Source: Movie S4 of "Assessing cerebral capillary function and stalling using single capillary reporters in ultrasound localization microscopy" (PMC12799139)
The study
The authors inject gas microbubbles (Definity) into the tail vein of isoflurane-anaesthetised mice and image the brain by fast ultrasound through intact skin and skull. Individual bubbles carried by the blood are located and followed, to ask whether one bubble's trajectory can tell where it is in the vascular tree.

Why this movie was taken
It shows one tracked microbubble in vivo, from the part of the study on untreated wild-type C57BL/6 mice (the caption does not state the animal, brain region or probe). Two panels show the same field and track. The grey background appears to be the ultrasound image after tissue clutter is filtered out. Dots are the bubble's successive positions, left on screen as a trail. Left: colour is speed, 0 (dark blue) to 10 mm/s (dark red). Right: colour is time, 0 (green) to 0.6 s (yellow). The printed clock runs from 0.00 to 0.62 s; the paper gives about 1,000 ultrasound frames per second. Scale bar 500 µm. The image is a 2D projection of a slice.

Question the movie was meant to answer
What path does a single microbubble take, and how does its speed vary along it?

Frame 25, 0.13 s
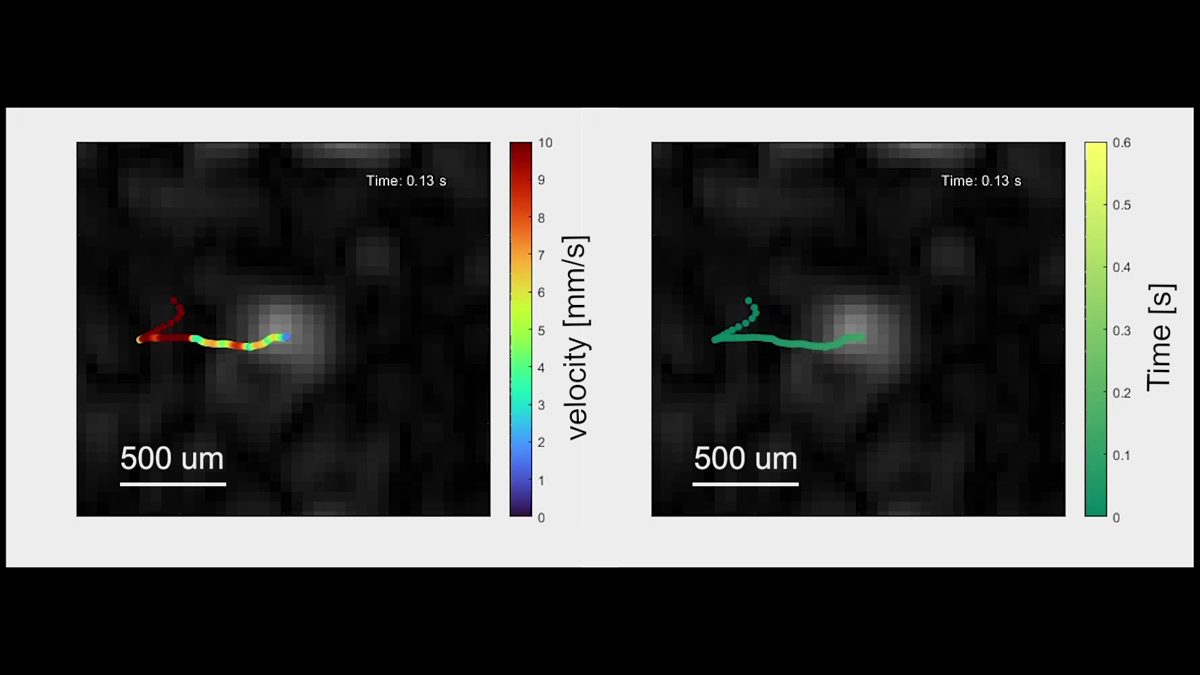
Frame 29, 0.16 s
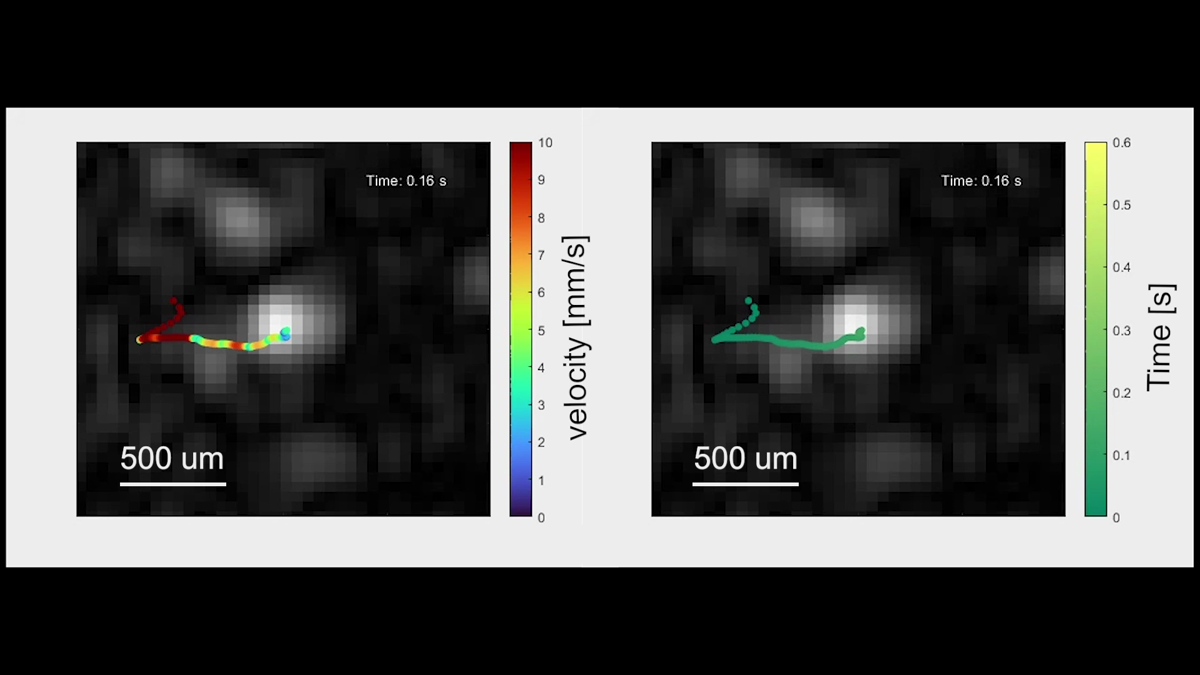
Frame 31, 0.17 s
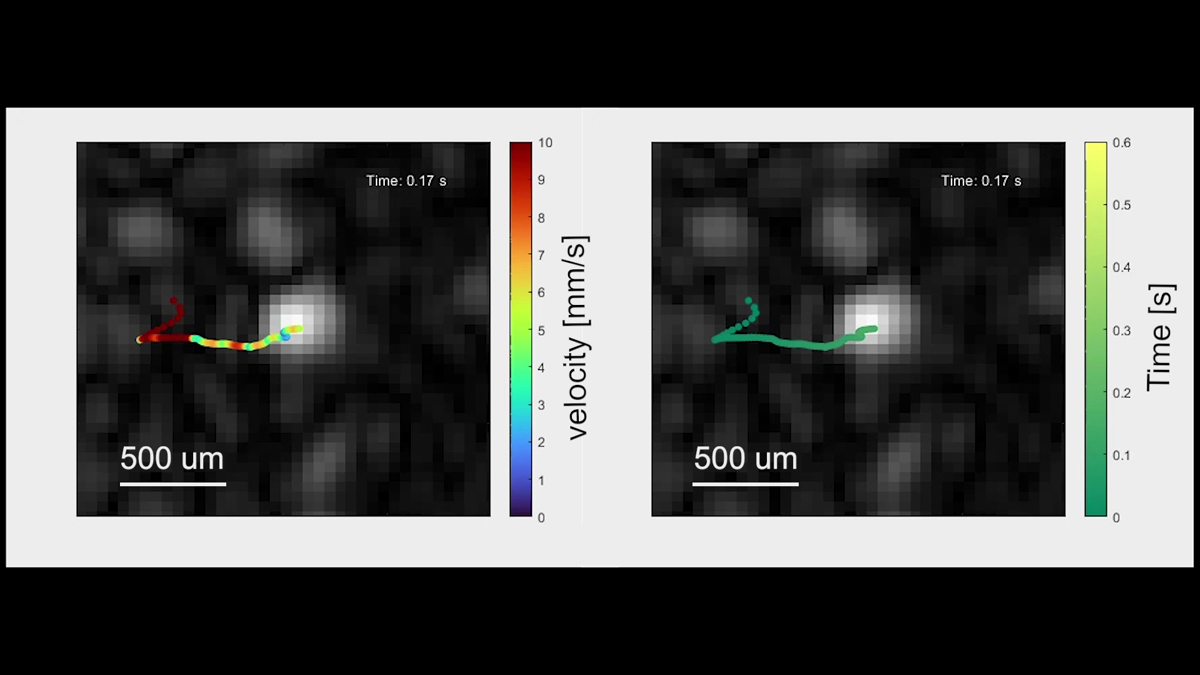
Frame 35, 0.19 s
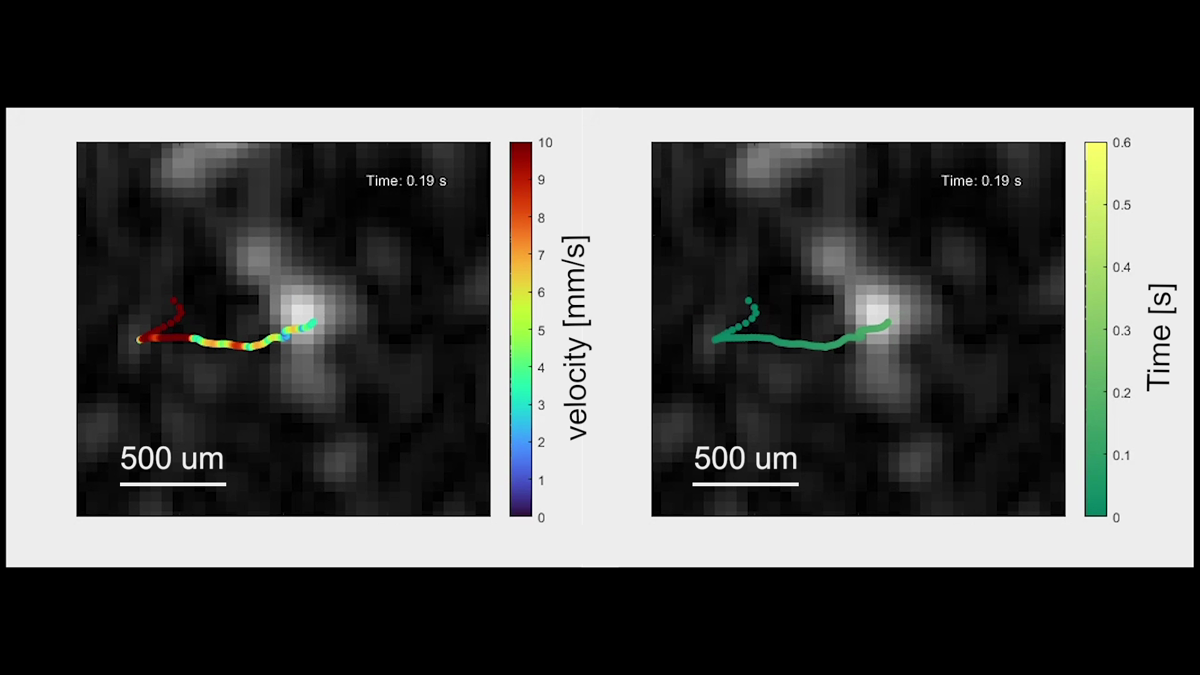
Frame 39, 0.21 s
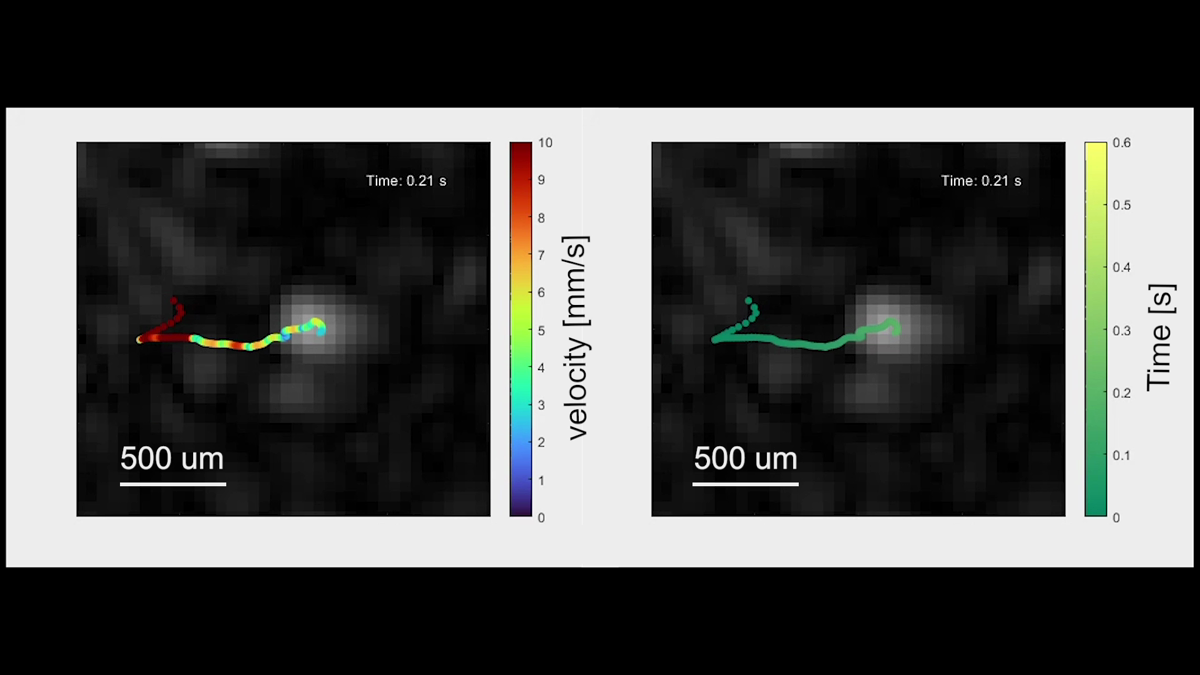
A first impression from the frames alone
The slow excursion begins and ends at nearly the same place. Seen: the bubble first nearly pauses at about 0.13-0.16 s. It then makes the hook and drifts for about 0.35 s inside an area of roughly 200 by 120 µm. It leaves at about 0.55-0.58 s, passing within about 50-60 µm of that first pause site. Adding up the net moves in the notes gives about 0.4 mm of slow path for almost no net displacement. Known: capillaries between arteriole and venule wind in three dimensions, so a closed projected loop is possible. Inference: a small arteriole and its drain may lie side by side here, joined by a short capillary loop, which would be a short transit. The bubble could instead have entered and left a loop lying mostly across the slice, or the tracker could have joined two bubbles at the knot.

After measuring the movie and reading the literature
Bubble's slow detour starts and ends nearby
In one tracked bubble in a mouse brain, the slow phase lasted about 0.4 seconds, stayed within roughly the bubble's own blurred image and ended about 50 to 90 micrometres from where it began, which is too fine a gap to show whether a tiny capillary loop lies there.

What would settle this finding could not be tested: whether other bubbles take the same route, and what the vessels do in depth. In the 0.62 s shown, 0 other bubbles complete the trip. Everything below rests on one track.

I followed the drawn track and, separately, the grey bubble spot with the drawing masked. Both run in from the left, slow at about 0.13 s, make a hook to the right, linger, and leave leftward along another line. The route is therefore not merely an overlay error.

The slow phase does begin and end close together, but less exactly than reported. Net displacement is 50 µm if the exit is put at frame 101, 66 µm at 103 and 89 µm at 105. The excursion spans about 191 by 95 µm, as claimed, yet the spot is roughly 296 by 243 µm wide, so the whole event fits inside one blurred bubble image. A quarter of position pairs more than 0.31 s apart are under 60 µm apart. The 0.4 mm path is not a vessel length: it runs from 961 to 215 µm with smoothing.

Was the bubble travelling or standing? In frames 40-95 its wander is about 0.08 spot widths, near a stalled bubble in Movie S6 sideways (0.09) but twice it vertically (0.04). Frame-to-frame noise is only 4-7 µm and displacement grows with time lag, so simple localization noise is not enough; slow motion, pulsation or clutter interference must contribute. The earlier hook, about 170 µm out and partly back, is probably real motion in projection.

The simplest account is an ordinary hairpin whose two projected limbs converge, from about 140 to 60-90 µm, toward the knot. That they are arteriole and venule is inference. A short loop, a longer path through a deliberately thick slice, and an exchange of bubbles inside one spot width, allowed by track joining within one wavelength and 100 ms, cannot be separated.

The source paper already plots this form: 3 of 3 tracks in Fig. 4E are hairpins with slow knots, although their ends look farther apart, 170-230 µm. Its text describes entry from an arteriole and exit by a venule. Fig. 3D and Fig. S6 show open paths, so closure is not general. Path length over start-to-end distance is already used for slow swirling bubbles in kidney. The observation is partly confirmed, its interpretation undecidable, and the finding ordinary.

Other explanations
1. A physically short loop joining side-by-side arteriole and venule (first reader's main inference), about 10%. FOR: a real projected hook, and an exit near the first slowing, closer than in Fig. 4E. AGAINST or untested: the elevational slice is deliberately thick, so travel in depth is unseen; at about 1 mm/s a 0.45 s slow phase could hide several hundred µm; 0 other bubbles repeat it.
2. Tracker joined two bubbles, about 15%. FOR: track pieces are joined within 1 wavelength and 100 ms, and neighbouring spots merge near the track at frames 19-20 and 33-36 (a check and supplied stills). AGAINST: one spot is visible throughout, its fitted amplitude does not vanish in frames 25-105, and the largest tip step in the knot is 38 µm, though 62 µm in the blob fit. A swap inside one spot width would be invisible.
3. Whole-field motion, overlay-only error or other, about 5%. The grey spot follows the overlay and other spots do not move with it (inspection for the latter).

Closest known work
PMC12799139 (source, opened) is the nearest: same method, three hairpin tracks with slow knots in Fig. 4E. Left over: a start-to-end distance for one more track, which is not a biological advance.
PMC11261989 (2024 preprint, opened by passages): same statement of entry by one arteriole and exit by one venule with varying transit times; closure not quantified in the passages read.
PMC11667240 (opened by passages): sensing ULM in human kidney; uses path length divided by start-to-end distance to find bubbles swirling slowly in glomeruli, and warns of 2D out-of-plane artefacts. Same measure, different organ.
PMC13746213 (only abstract text available): fuller connected artery-capillary-vein tracks with another clutter filter; no closure claim in that text.
Searches in checks gave nothing closer by title or abstract.

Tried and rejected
A high-threshold frame difference lost the tip where dots overlap, so colour changes from both panels were combined. My first visual scale from a resampled picture was replaced by direct bar measurement. Kymographs along inflow and return show the tracked bubble clearly, which is their positive control, but 0 other bubbles complete the trip; brief brightening on the inflow near 0.29 and 0.38 s did not reach and leave the knot. Movie S3 was viewed as a dwelling control but not measured because other spots crowd it. Movie S6 was used instead. Pure localization noise as the whole cause of the knot was rejected: noise is 4-7 µm against an SD of 20 µm.

